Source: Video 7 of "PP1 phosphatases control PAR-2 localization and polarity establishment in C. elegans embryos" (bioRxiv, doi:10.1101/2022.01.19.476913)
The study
The authors use RNAi, mutants and live imaging of one-cell C. elegans embryos to ask whether PP1 phosphatases act on PAR-2. It was already known that the kinase PKC-3 phosphorylates PAR-2 and inhibits its binding to the cortex (the cell edge).

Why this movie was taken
PAR-2 contains a short sequence resembling a PP1 docking motif (RLFF). Leucine 165 was changed to valine in the endogenous gfp::par-2 gene, bringing the motif closer to the optimal RVxF form, which binds PP1 more strongly in vitro. Left panel: gfp::par-2 control embryo. Right panel: gfp::par-2(L165V) embryo. Green is GFP-tagged PAR-2 in both. Images are midplane fluorescence, one frame every 10 s, beginning at an early one-cell stage and including the first division; no clock is printed. The paper's figures place anterior left and posterior right. Scale bar 5 µm.

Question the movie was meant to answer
Where is PAR-2 in the embryo over time, and does the L165V change alter its distribution compared with the control?

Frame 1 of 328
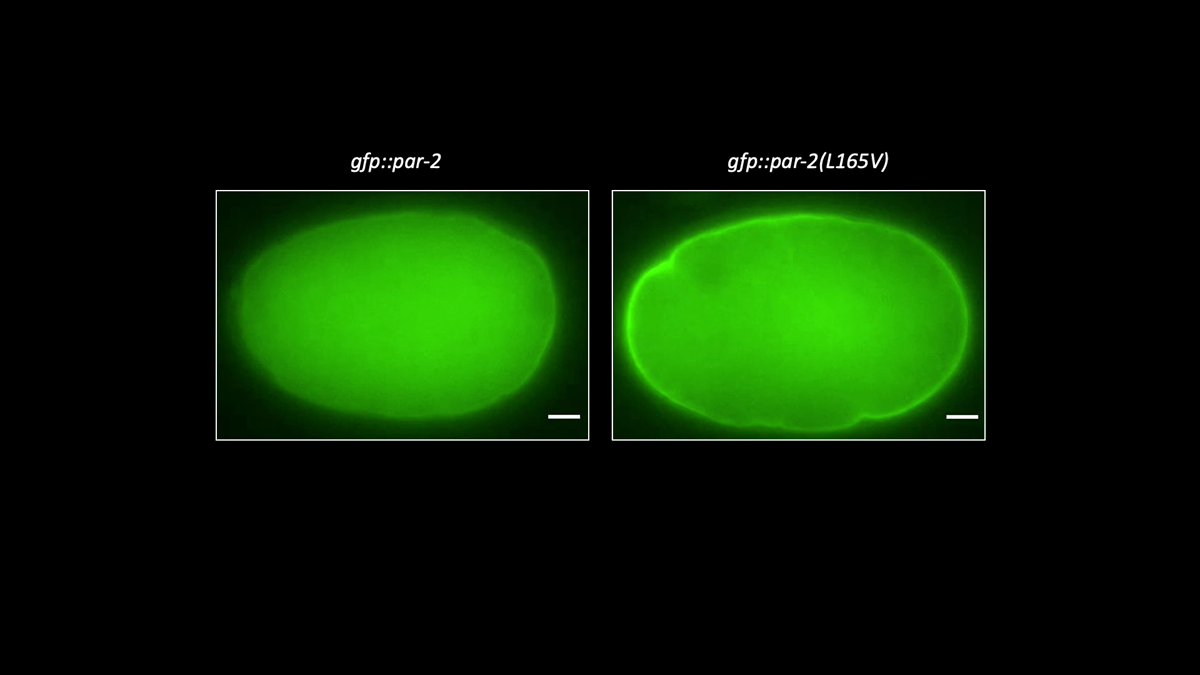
The one-cell C. elegans embryo is about to divide its cortex into opposing domains that set up an unequal first division. Normally PAR-2 is first kept off the membrane by PKC-3, which phosphorylates it. A cue from the sperm-derived centrosomes, together with actomyosin flow that carries PKC-3 and its partners toward the anterior, then lets PAR-2 load at the posterior. Removing the phosphates should favour loading, so a PAR-2 that docks PP1 more strongly might bind cortex where PKC-3 would normally exclude it. L165V tests that idea.

Both zygotes still look unpolarized or only at the start of polarization. In the control, GFP::PAR-2 is mostly in the cytoplasm, with only a faint rim and no clear posterior crescent. The L165V protein already lines nearly the whole cortex, including the anterior pole, while a substantial cytoplasmic pool remains. Its cortex is also indented in several places, consistent with the actomyosin ruffling of this stage; the extra brightness at the deepest fold may partly be membrane doubled up in the light path. The round, PAR-2-poor area beside that fold is probably the maternal pronucleus.

The two embryos may not be exactly stage-matched, and early wild-type embryos can carry some PAR-2 at the anterior cortex, so what matters next is whether the mutant clears its anterior.

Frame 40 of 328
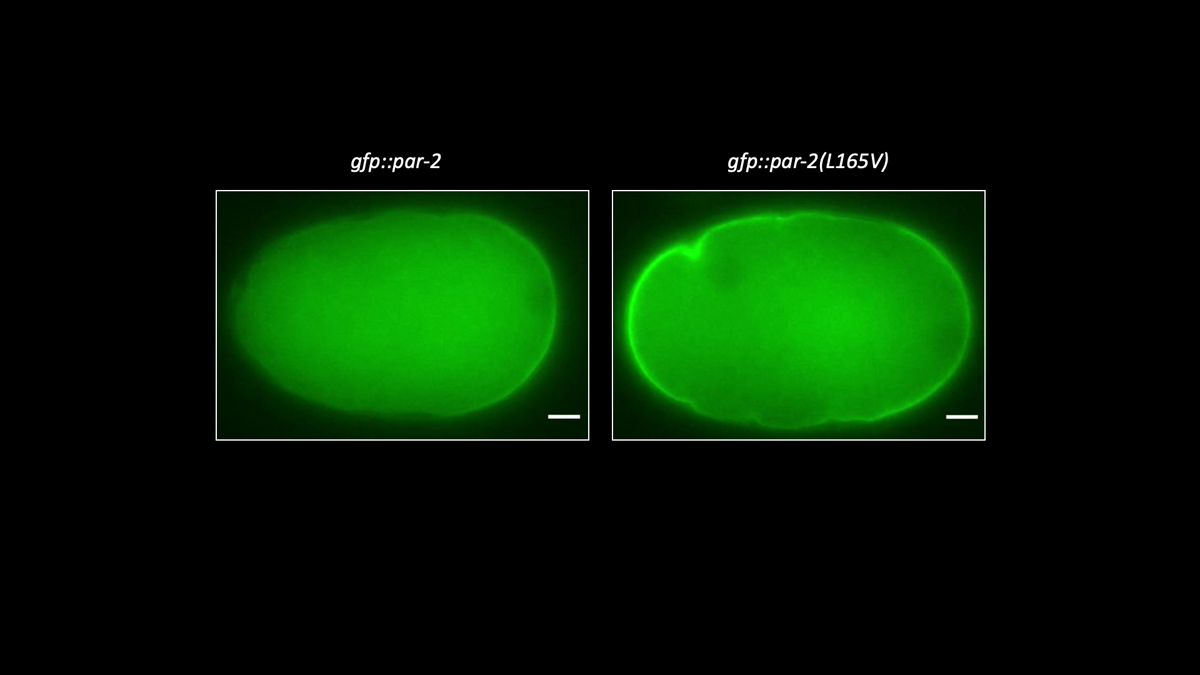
The control zygote is beginning to break symmetry. A thin PAR-2 rim now marks its posterior cortex while the anterior stays nearly bare, and shallow ruffles come and go at the posterior shoulders, leaving that end smooth. That fits local relaxation of actomyosin and anterior-directed flow as PAR-2 starts to load. A PAR-2-poor round area now sits against the posterior pole, probably the paternal pronucleus, whose centrosomes would supply the cue.

The L165V zygote has not cleared its anterior. PAR-2 remains strong there as well as along the posterior, while parts of the lateral cortex are weaker. Its cortex still contracts: the anterior-side fold deepens, and another fold toward the posterior deepens then relaxes. So contractility alone is not removing anterior PAR-2, probably because PP1 counteracts PKC-3 phosphorylation, though a delayed or misplaced cue remains possible. The overall dimming of both cytoplasms probably reflects bleaching or display changes, not PAR-2 moving to the cortex.

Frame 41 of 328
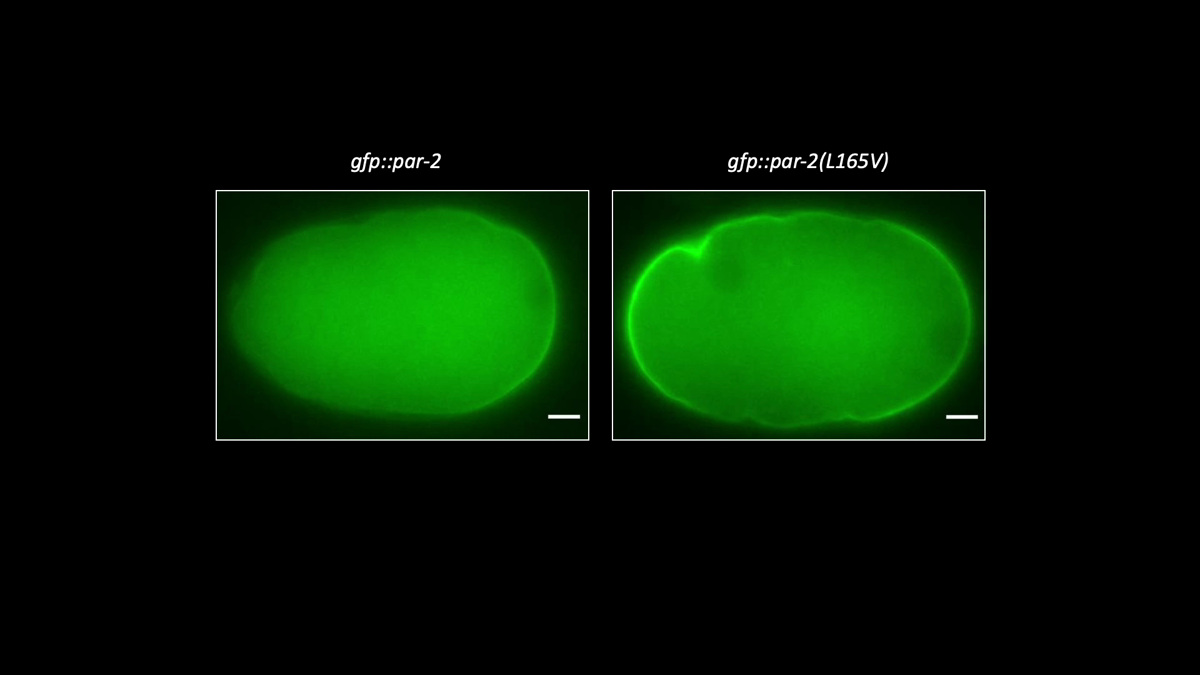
PAR-2 distribution barely changes over these 10 s, but the actomyosin cortex keeps contracting in both zygotes. In the control, shallow indentations become clearer along one flank and at its posterior shoulder, while the posterior pole stays smooth with its thin PAR-2 rim and the anterior remains almost bare. This fits a cortex that is relaxed near the pole and contractile elsewhere.

The L165V zygote keeps its anterior-side fold and its strong anterior PAR-2, with the maternal pronucleus still beside the fold. A faint PAR-2-poor area also lies near its posterior pole. If this is the paternal pronucleus, the polarizing cue is probably in its usual place, which makes a misplaced cue less likely, though not a weak or late one.

The L165V cytoplasm dims abruptly in this step, but so does the empty space around that embryo, and the control only continues its slow fading. The drop is therefore an illumination or display change in the mutant recording and not PAR-2 loading.

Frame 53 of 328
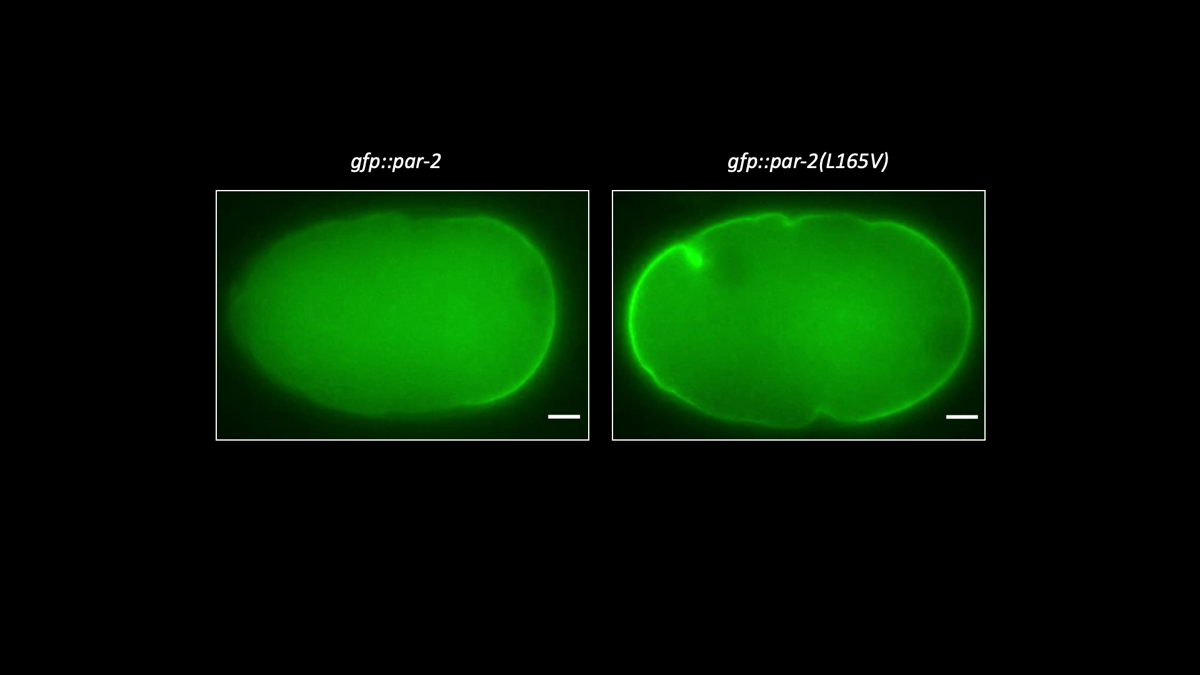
The control zygote is now establishing its posterior domain. Over these 40 s its PAR-2 rim sharpens and spreads from the posterior pole along both flanks, more strongly on one, and the cortex it covers becomes smooth while ruffles persist further forward. This fits anterior-directed actomyosin flow clearing PKC-3 and its partners as PAR-2 loads behind them. The anterior stays nearly bare.

The L165V zygote appears to respond to the cue too: on one flank, a fold moves a few micrometres toward the anterior and deepens, a plausible speed for cortical flow, leaving smooth, PAR-2-lined cortex behind it and PAR-2-poor cortex just ahead. The clearer paternal pronucleus near that pole fits a normally placed cue. PAR-2 nevertheless stays strong at the anterior, so the embryo now looks bipolar, with PAR-2 at both ends. Flow thus seems present but insufficient, probably because PP1 keeps anterior PAR-2 dephosphorylated; weaker flow could contribute. The very bright anterior-side fold has pinched inward, so its brightness probably reflects two apposed membranes more than new loading.

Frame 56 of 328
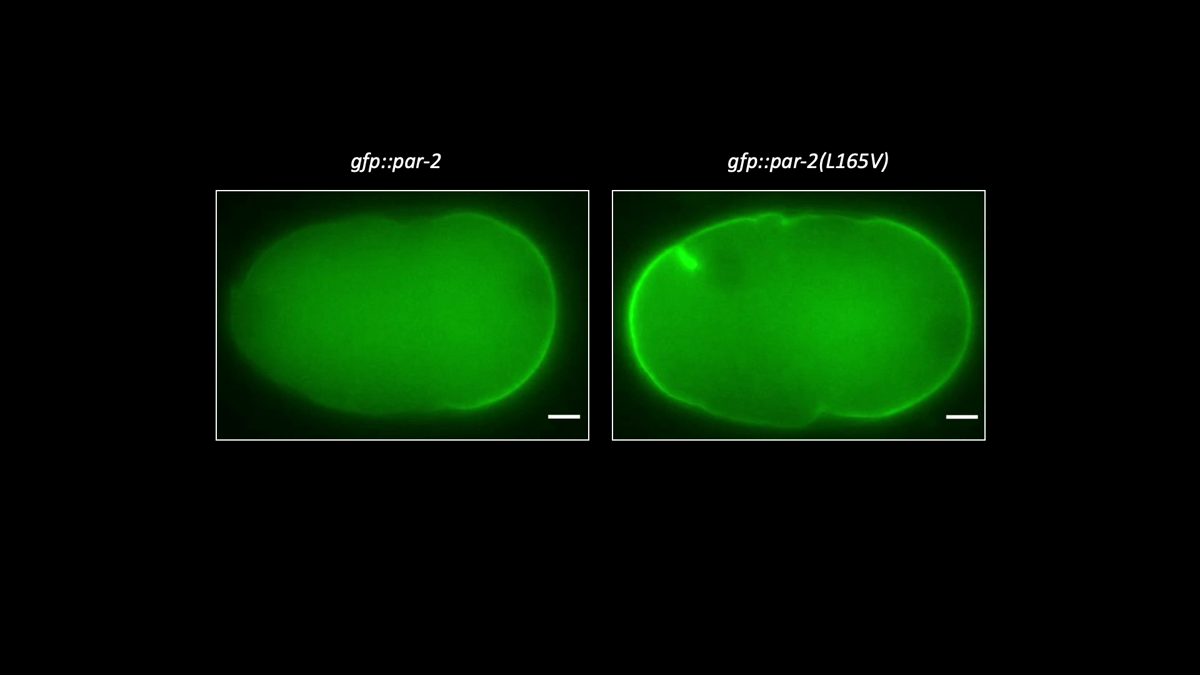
The control zygote is segregating its cortex into two mechanical states. The PAR-2-lined posterior cortex rounds into a smooth cap, and its rim reaches slightly further forward along one flank. Just ahead of it, near mid-embryo, the opposite flank draws inward. This is probably actomyosin contracting at the edge of the relaxed domain, perhaps an early pseudocleavage furrow. The cytoplasm dims abruptly without a matching cortical gain, so that is not evidence of loading.

The L165V zygote stays bipolar. Its posterior-side fold softens into a step, still separating PAR-2-lined cortex from PAR-2-poor cortex ahead. Small ruffles on one anterior flank flatten while PAR-2 there remains strong, so this cortex may be locally less contractile, as at the posterior. The anterior fold is now a straight inward bar, supporting apposed membranes.

All of this is one recorded step of about 10 s, a rate of change expected of ruffling actomyosin.

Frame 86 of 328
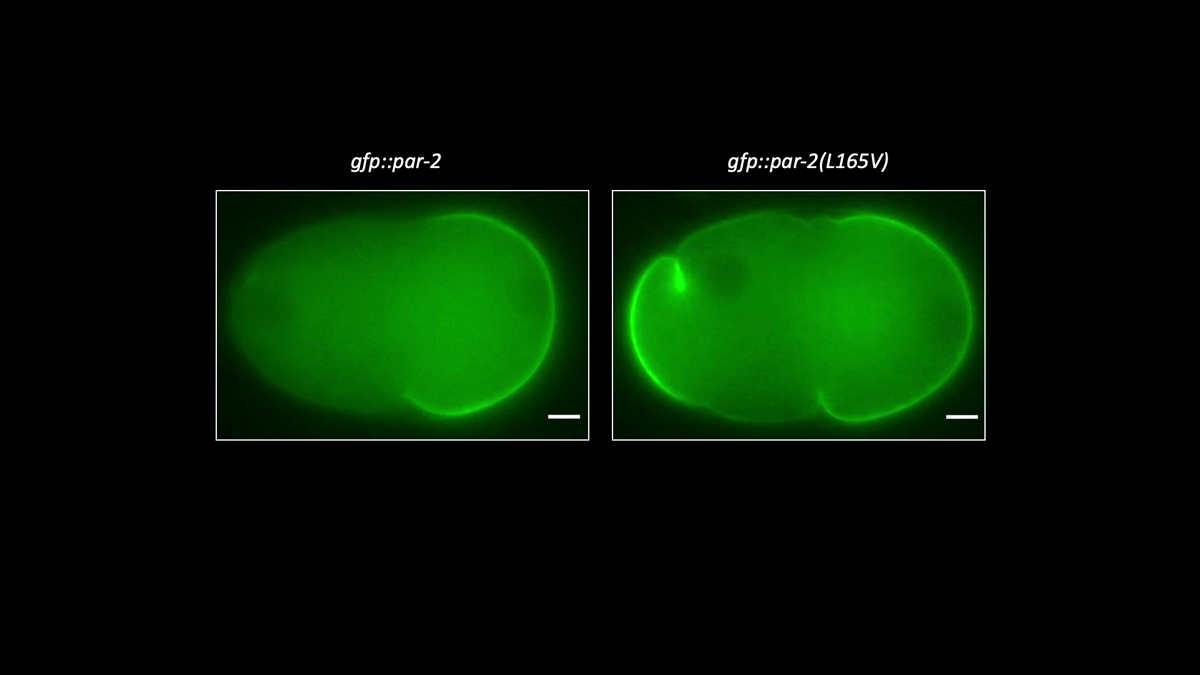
The L165V zygote is now resolving into three cortical zones instead of the control's two. PAR-2 fades along the flank behind the anterior fold and its small ruffles flatten, while PAR-2 stays strong in the anterior and posterior caps. Whole-embryo bleaching would not thin only the middle. The mutant protein can therefore still be lost from cortex, probably because PKC-3 and its partners collect in this central band and locally outcompete PP1. L165V seems to shift the balance, not abolish antagonism. The anterior fold swings upright, bounding a smooth, bulging PAR-2 cap, and the posterior-side fold sharpens at the other boundary. This suggests flow converging from both ends, with the anterior cortex behaving like a second posterior.

In the control, PAR-2 reaches mid-embryo along one flank, ending at a new indentation, while the opposite notch deepens then relaxes. This fits pseudocleavage at a single boundary. A PAR-2-poor disc near its anterior pole is probably the maternal pronucleus.

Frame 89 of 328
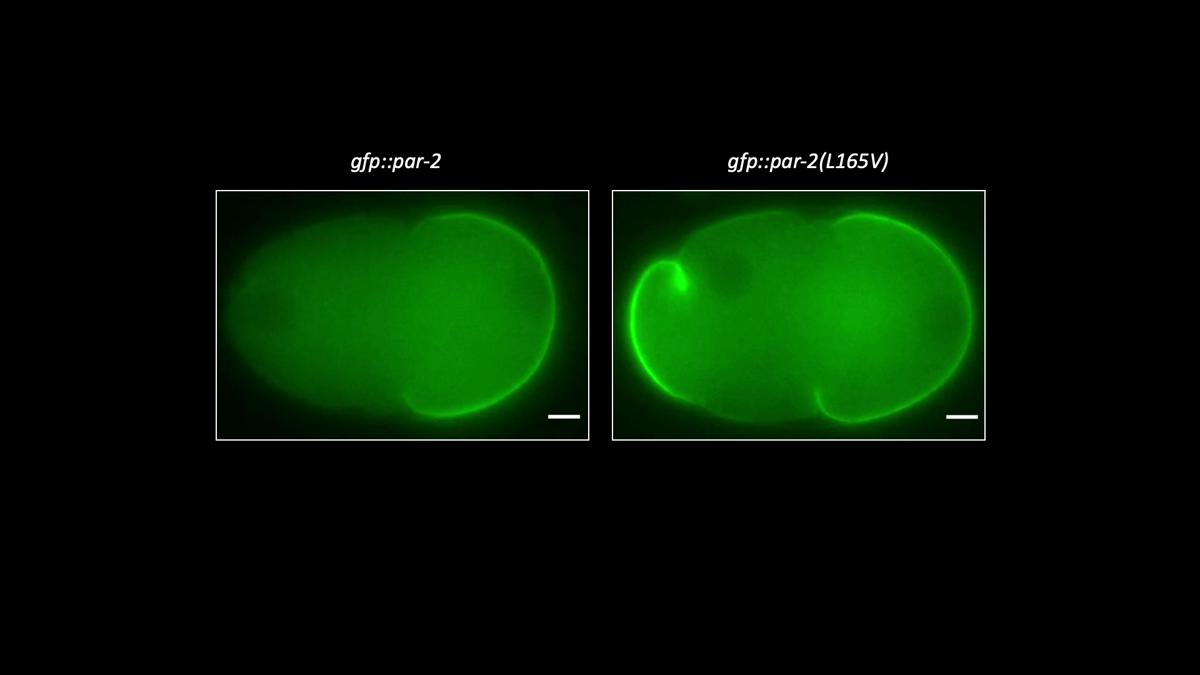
The control zygote now draws its cortex inward on both flanks at the front edge of the PAR-2 domain. The flank that had relaxed is notched again, with the PAR-2 rim ending at the notch, while the opposite indentation sharpens. This supports a pseudocleavage furrow, probably formed where contractile anterior cortex meets the relaxed posterior cap. The anterior stays nearly bare. The cytoplasm dims with no matching gain at the cortex, so this is not loading.

The L165V zygote tightens its posterior-side boundary in much the same way: the fold there reaches slightly deeper and further forward, and small ripples on the opposite flank give way to a clearer step where PAR-2 begins. The posterior half of the polarity machinery thus seems to work despite the mutation. The anterior PAR-2 cap does not shrink, though its bounding fold shortens and tilts slightly, so the embryo remains bipolar with a PAR-2-poor middle.

All of this appears in one step, probably about 10 s of development.

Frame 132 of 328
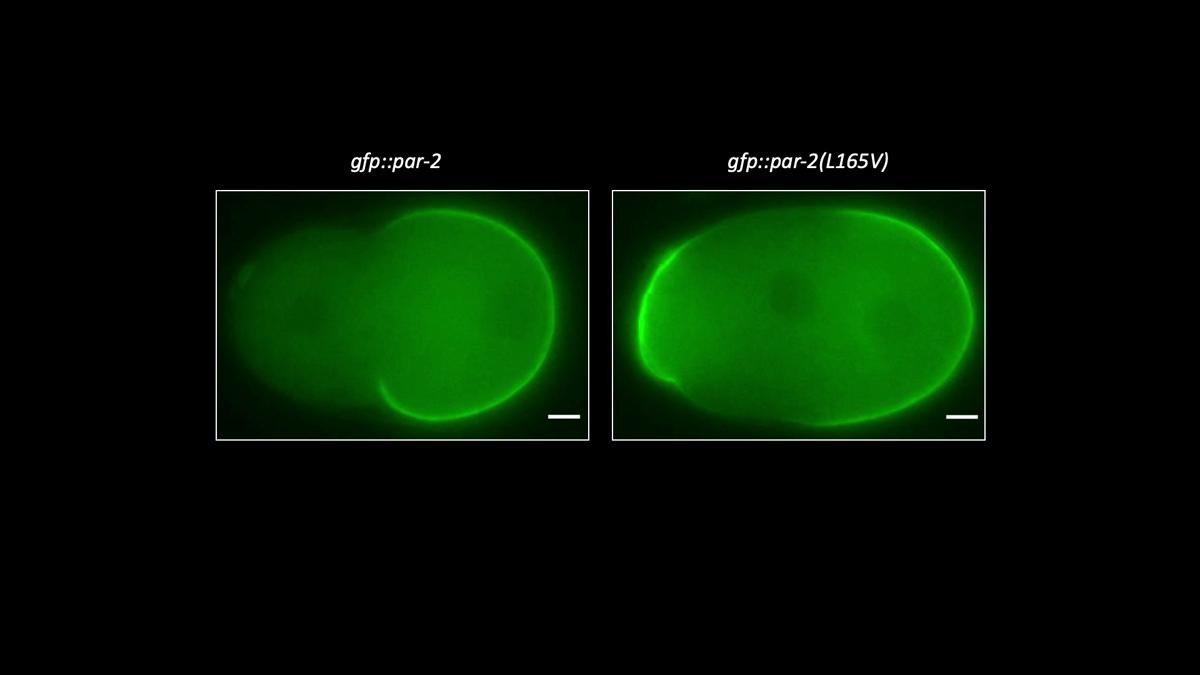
The L165V zygote is moving past pseudocleavage without losing its bipolar polarity. Its posterior-side indentations relax first, leaving a smooth oval. The maternal pronucleus leaves the anterior fold for mid-embryo and the paternal one moves off the posterior pole, probably drawn together by the sperm asters' microtubules. This supports both pronuclear identifications. The anterior fold opens out, losing its inward bright bar as expected for apposed membranes, yet PAR-2 stays strong over the cap, so its retention there does not depend on that fold. The cap then flattens and crinkles, its opposite edge forming a step, probably renewed local contraction; the brighter rim may partly reflect bunched membrane. PAR-2 still leaves mid-embryo cortex nearly bare, so the two domains remain separate.

Both posterior poles load more PAR-2: their rims brighten while the nearby cytoplasm dims, more so in L165V, so its normal domain still matures.

The control lags slightly: its pseudocleavage furrow deepens and shifts a little anteriorly with the PAR-2 edge, while the maternal pronucleus only starts moving inward. A faint anterior spot is probably a polar body, not an anterior PAR-2 domain.

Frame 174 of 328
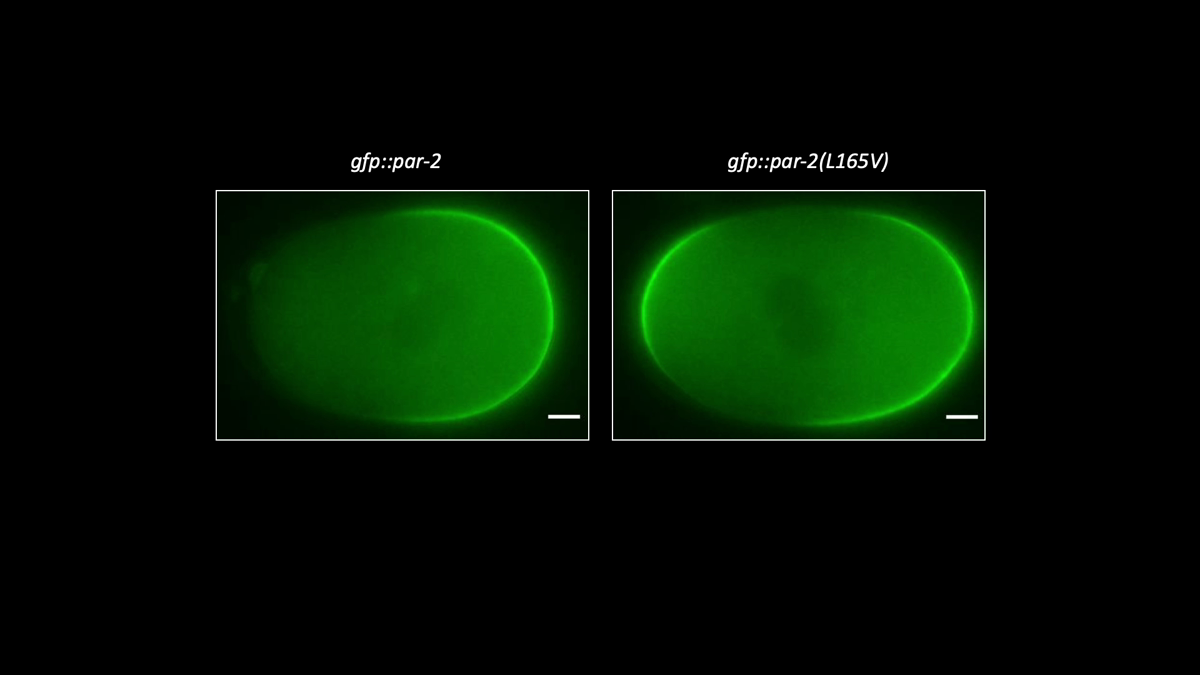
Both zygotes are leaving the flow-driven establishment phase for maintenance, and each fills in the PAR-2 pattern it built. At both posterior poles PAR-2 keeps building up: the control rim brightens by more than a third while its cytoplasm dims slightly, so this is loading that outlasts the furrow. In the control, the pseudocleavage furrow relaxes, the anterior pole draws back about 3 µm and the cortex becomes a smooth oval. The PAR-2 domain still ends near mid-embryo, so a standing furrow is not needed to hold that boundary; from other work, mutual antagonism with PKC-3 probably does so. The maternal pronucleus moves posteriorly and, by the end, a faint PAR-2-poor patch near mid-embryo suggests the pronuclei have met and are centring.

The L165V zygote is about 40 s ahead: its pronuclei meet in the posterior half, then move together to the centre. The pair turns from lying roughly along the long axis to a steeper tilt, probably as microtubule pulling rotates the centrosomes toward that axis. Its anterior pole drew back in the same way, so part of the cap's flattening was probably ordinary rounding. The cap now uncrinkles and its rim becomes thinner and more even, supporting membrane bunching as part of its earlier brightness. Yet both caps persist around a PAR-2-poor middle, so anterior retention outlasts the ruffling.

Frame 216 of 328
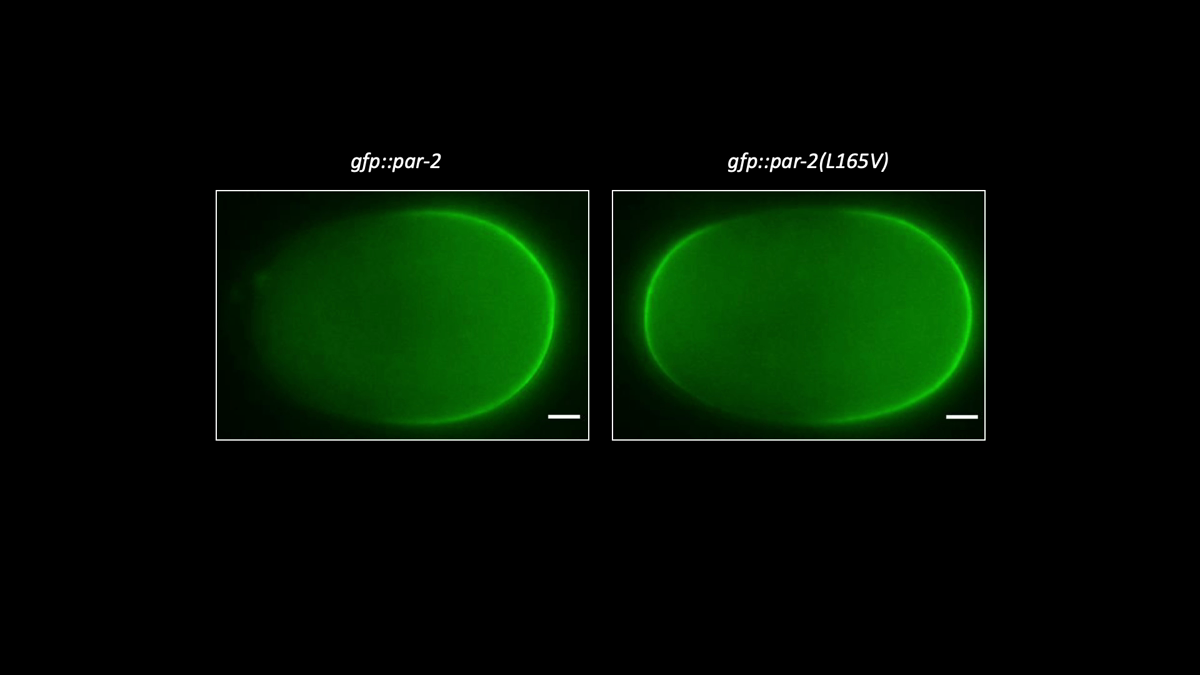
Both zygotes are entering mitosis with their PAR-2 patterns intact. In the L165V zygote, the joined pronuclei stay near mid-embryo as a PAR-2-poor area, then blur and nearly vanish over the middle of the interval. The control's fainter central patch also fades, slightly later. This fits nuclear envelopes becoming permeable and letting cytoplasmic GFP::PAR-2 mix in. In L165V a faint PAR-2-poor band along the long axis then takes the place of the pronuclei. It is probably the assembling spindle and its asters, which would exclude cytoplasm; the spindle itself is unlabelled, so this stays an inference.

The control's PAR-2 boundary holds near mid-embryo and its anterior cortex stays nearly bare. The L165V zygote keeps both caps around a PAR-2-poor middle. Its anterior rim dims only in step with the cytoplasm, and the cap keeps its length of nearly 30 µm of midplane cortex, so bleaching is enough to explain the dimming. The bipolar pattern is thus stable through maintenance, probably because PP1 still offsets PKC-3 at the anterior, and does not simply reflect late clearing.

